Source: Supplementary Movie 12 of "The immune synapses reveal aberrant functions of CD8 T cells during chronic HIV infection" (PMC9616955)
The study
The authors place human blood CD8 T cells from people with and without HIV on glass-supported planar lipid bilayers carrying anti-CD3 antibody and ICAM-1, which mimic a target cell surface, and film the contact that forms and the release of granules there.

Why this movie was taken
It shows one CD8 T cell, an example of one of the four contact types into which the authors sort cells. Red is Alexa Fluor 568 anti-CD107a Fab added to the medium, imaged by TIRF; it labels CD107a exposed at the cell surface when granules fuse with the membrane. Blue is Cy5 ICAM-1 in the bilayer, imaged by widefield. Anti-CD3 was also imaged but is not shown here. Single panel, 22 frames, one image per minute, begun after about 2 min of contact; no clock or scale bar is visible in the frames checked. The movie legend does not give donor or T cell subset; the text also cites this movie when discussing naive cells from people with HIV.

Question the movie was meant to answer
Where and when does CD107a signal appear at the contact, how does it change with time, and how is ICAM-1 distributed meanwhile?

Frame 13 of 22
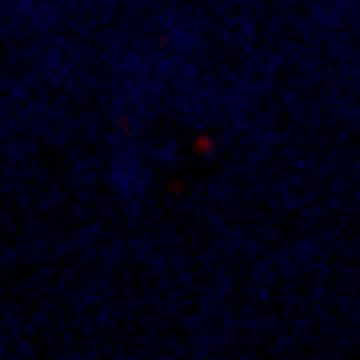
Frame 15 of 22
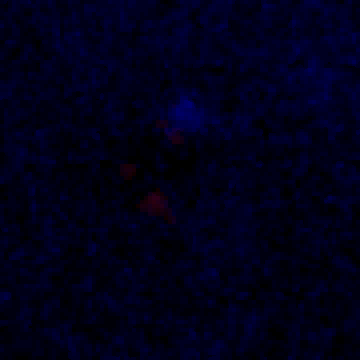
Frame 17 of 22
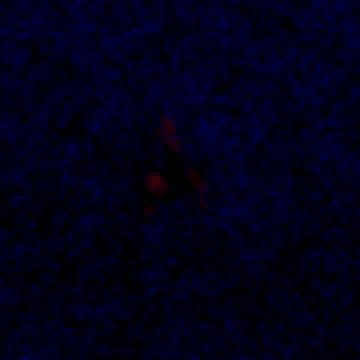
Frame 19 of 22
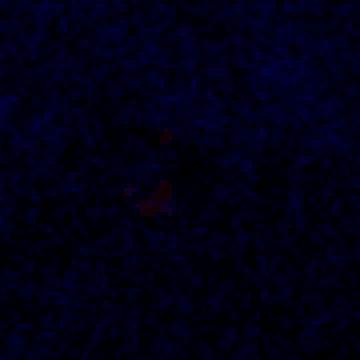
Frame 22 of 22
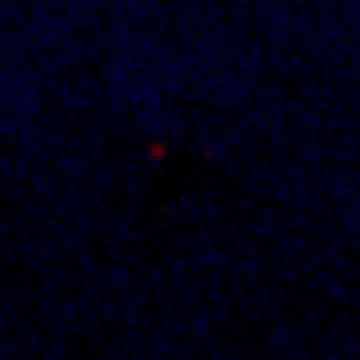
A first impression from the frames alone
CD107a returns to a few sites on the border of the zone. Seen: late CD107a comes and goes, but not all over the contact. A signal at almost the same upper-border place appears in frames 11, 12, 15, 16, 17 and 19 to 21, and one at the lower border in frames 12, 14 to 17 and 19. The sharp side spot of frame 13 and the brighter half of the double spot in frame 21 lie at nearly the same place, eight minutes apart with almost nothing there between. This qualifies the earlier description of ever-changing sites. Inference: the zone border may hold a few durable docking or retrieval sites, such as places where microtubules meet the cortex or gaps in actin. The border is short, so chance coincidence must be excluded.

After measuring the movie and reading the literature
Fixed CD107a return sites not shown beyond chance
In the one T cell filmed with this contact type, late flashes of a granule-release marker seem to return to the same few places at the contact edge, but over the 12 frames this is not reliably more than chance would give in so small a contact; a weak top-and-bottom clustering in seven of those frames remains unexplained.

First, what is missing. One focal cell was filmed (1 of 1), so repeat is untestable. Nothing labels microtubules, actin or fusion, and one frame per minute cannot tell new release from lingering CD107a. Cause is therefore untested.

The spots are there. Using the same cell's anti-CD3 channel from Movie 11 as a ruler, I located 33 CD107a maxima on or beside the contact in frames 11-22. An upper signal appears in 6 of 12 frames, a lower one in 8 of 12, and the right-hand spots of frames 13 and 21 lie 2 camera pixels apart. Three details fail. The upper signal is almost absent in frames 20-21. The lower one wanders by up to 8 pixels in a patch about 22 wide, once near the centre. And spots are not concentrated at the anti-CD3 edge (70% within 3 pixels, 65% expected, p = 0.35).

Is return more than crowding? Two or more minutes apart there are 29 close pairs; shuffling spots at the same depth, or rotating frames, gives 22-24 (p = 0.09, 0.16), and the excess vanishes without alignment. Against me, the reader's own border-only null gives p = 0.016, and counting neighbouring frames gives an excess on all three nulls (p = 0.002-0.028), which short persistence could produce. A pair as close as frames 13 and 21 is expected by chance about two times in three. Simulated strong sites were detected at least 91% of the time, weaker ones only 58-77%. Rotation tests found recurrence in mature and multifocal contacts, although the multifocal spot excess fades by two to four minutes.

One pattern also stands against pure chance. In frames 11-17 spots sit at opposite ends, top and bottom (p up to 0.035), and images correlate (p = 0.017). Over all 12 frames this is mixed (axial p = 0.02-0.16; image p = 0.042 aligned, 0.072 unaligned). In frames 18-22, with few spots, it is absent. These windows were chosen afterwards. Lingering CD107a, a lobed patch, TIRF height or display cut-off could each contribute; that is inference.

Published work places degranulation near engaged integrins and in thin actin, and finds actin clearances stochastic. The source paper says granules appear randomly over this interface, citing this movie; its kymograph shows fading. I reject border sites lasting the whole period as unsupported, not disproved, and rate the two-ended bias a weak lead.

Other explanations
1. Durable release or retrieval sites on the border (reader). For: top/bottom bias in frames 11-17; border-only null p = 0.016. Against: no bias in frames 18-22, lower spots wander 8 px, no enrichment at the anti-CD3 edge, result depends on alignment and null. Weak sites remain possible (power 58-77%). Mechanism untested. About 0.12.
2. Lasting surface patches blinking through TIRF height change or display cut-off. For: lowest non-zero red value is 8 or 16 in every frame, the rest exactly 0, suggesting a clipped display; patch area swings from 346 px (frame 18) to 529 (frame 19); recurrence is clearest when neighbouring frames are counted. Against: frame 13 right spot appears at full strength and vanishes in a minute (sums 16, 889, 0). About 0.1 as the main cause, probably contributes.
3. Spots confined to dim anti-CD3 gaps, or Fab kept out of the dense patch. For: mean green percentile 0.41-0.46 in frames 11-22. Against: z = -0.9 to -1.5, not significant; frames 6-10 go the other way (0.63, z = 2.15). About 0.05.
4. Bleed-through from anti-CD3. Against: late red does not follow bright green; the early excess at z = 2.15 in frames 6-10 leaves a little room there. About 0.03.

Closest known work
Nearest: PMC9616955 (opened), the same movie; calls the granules random over the focal contact. Left as new: only a post hoc two-ended bias in 7 frames of one cell.
PMC9184626 (opened): pHluorin-Lamp1 degranulation in mouse CTLs clusters near ICAM-1/pMHC spots and LFA-1 force. Same: position not uniform. Differs: fusion reporter, imposed pattern; re-use of sites not in the passages read.
PMC4546685 (opened): human CTL granules dwell a mean of 28.5 s, up to 239 s, moving between near-immobile periods; no hit for same-site or hot-spot words.
PMC3172191 (opened): NK degranulation in local actin hypodensities; re-use over minutes not in the passages read.
PMC5835143 (opened): actin clearances form and vanish stochastically, independent of granules; but one degranulation shown in a persistent clearance.
PMC11655906 and PMC5241346 (not opened): granule-membrane endocytosis.

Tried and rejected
Border enrichment (p = 0.35). Single favoured sector (p = 0.48-0.95). Frame 13/21 pair as special (chance 64%). Avoidance or preference for bright anti-CD3 or ICAM-1 in frames 11-22 (|z| <= 1.5); a separate test of blue at spots against the whole patch gave p = 0.055 for lower blue. Alignment on small green satellites failed: they come and go and move, so patch centroid and raw coordinates were both used. Frames before 11 were left out of the spot recurrence test because the patch centroid jumps about 9 px between frames 10 and 11; the image test on frames 6-10 gave p = 0.41 at lag >=2.

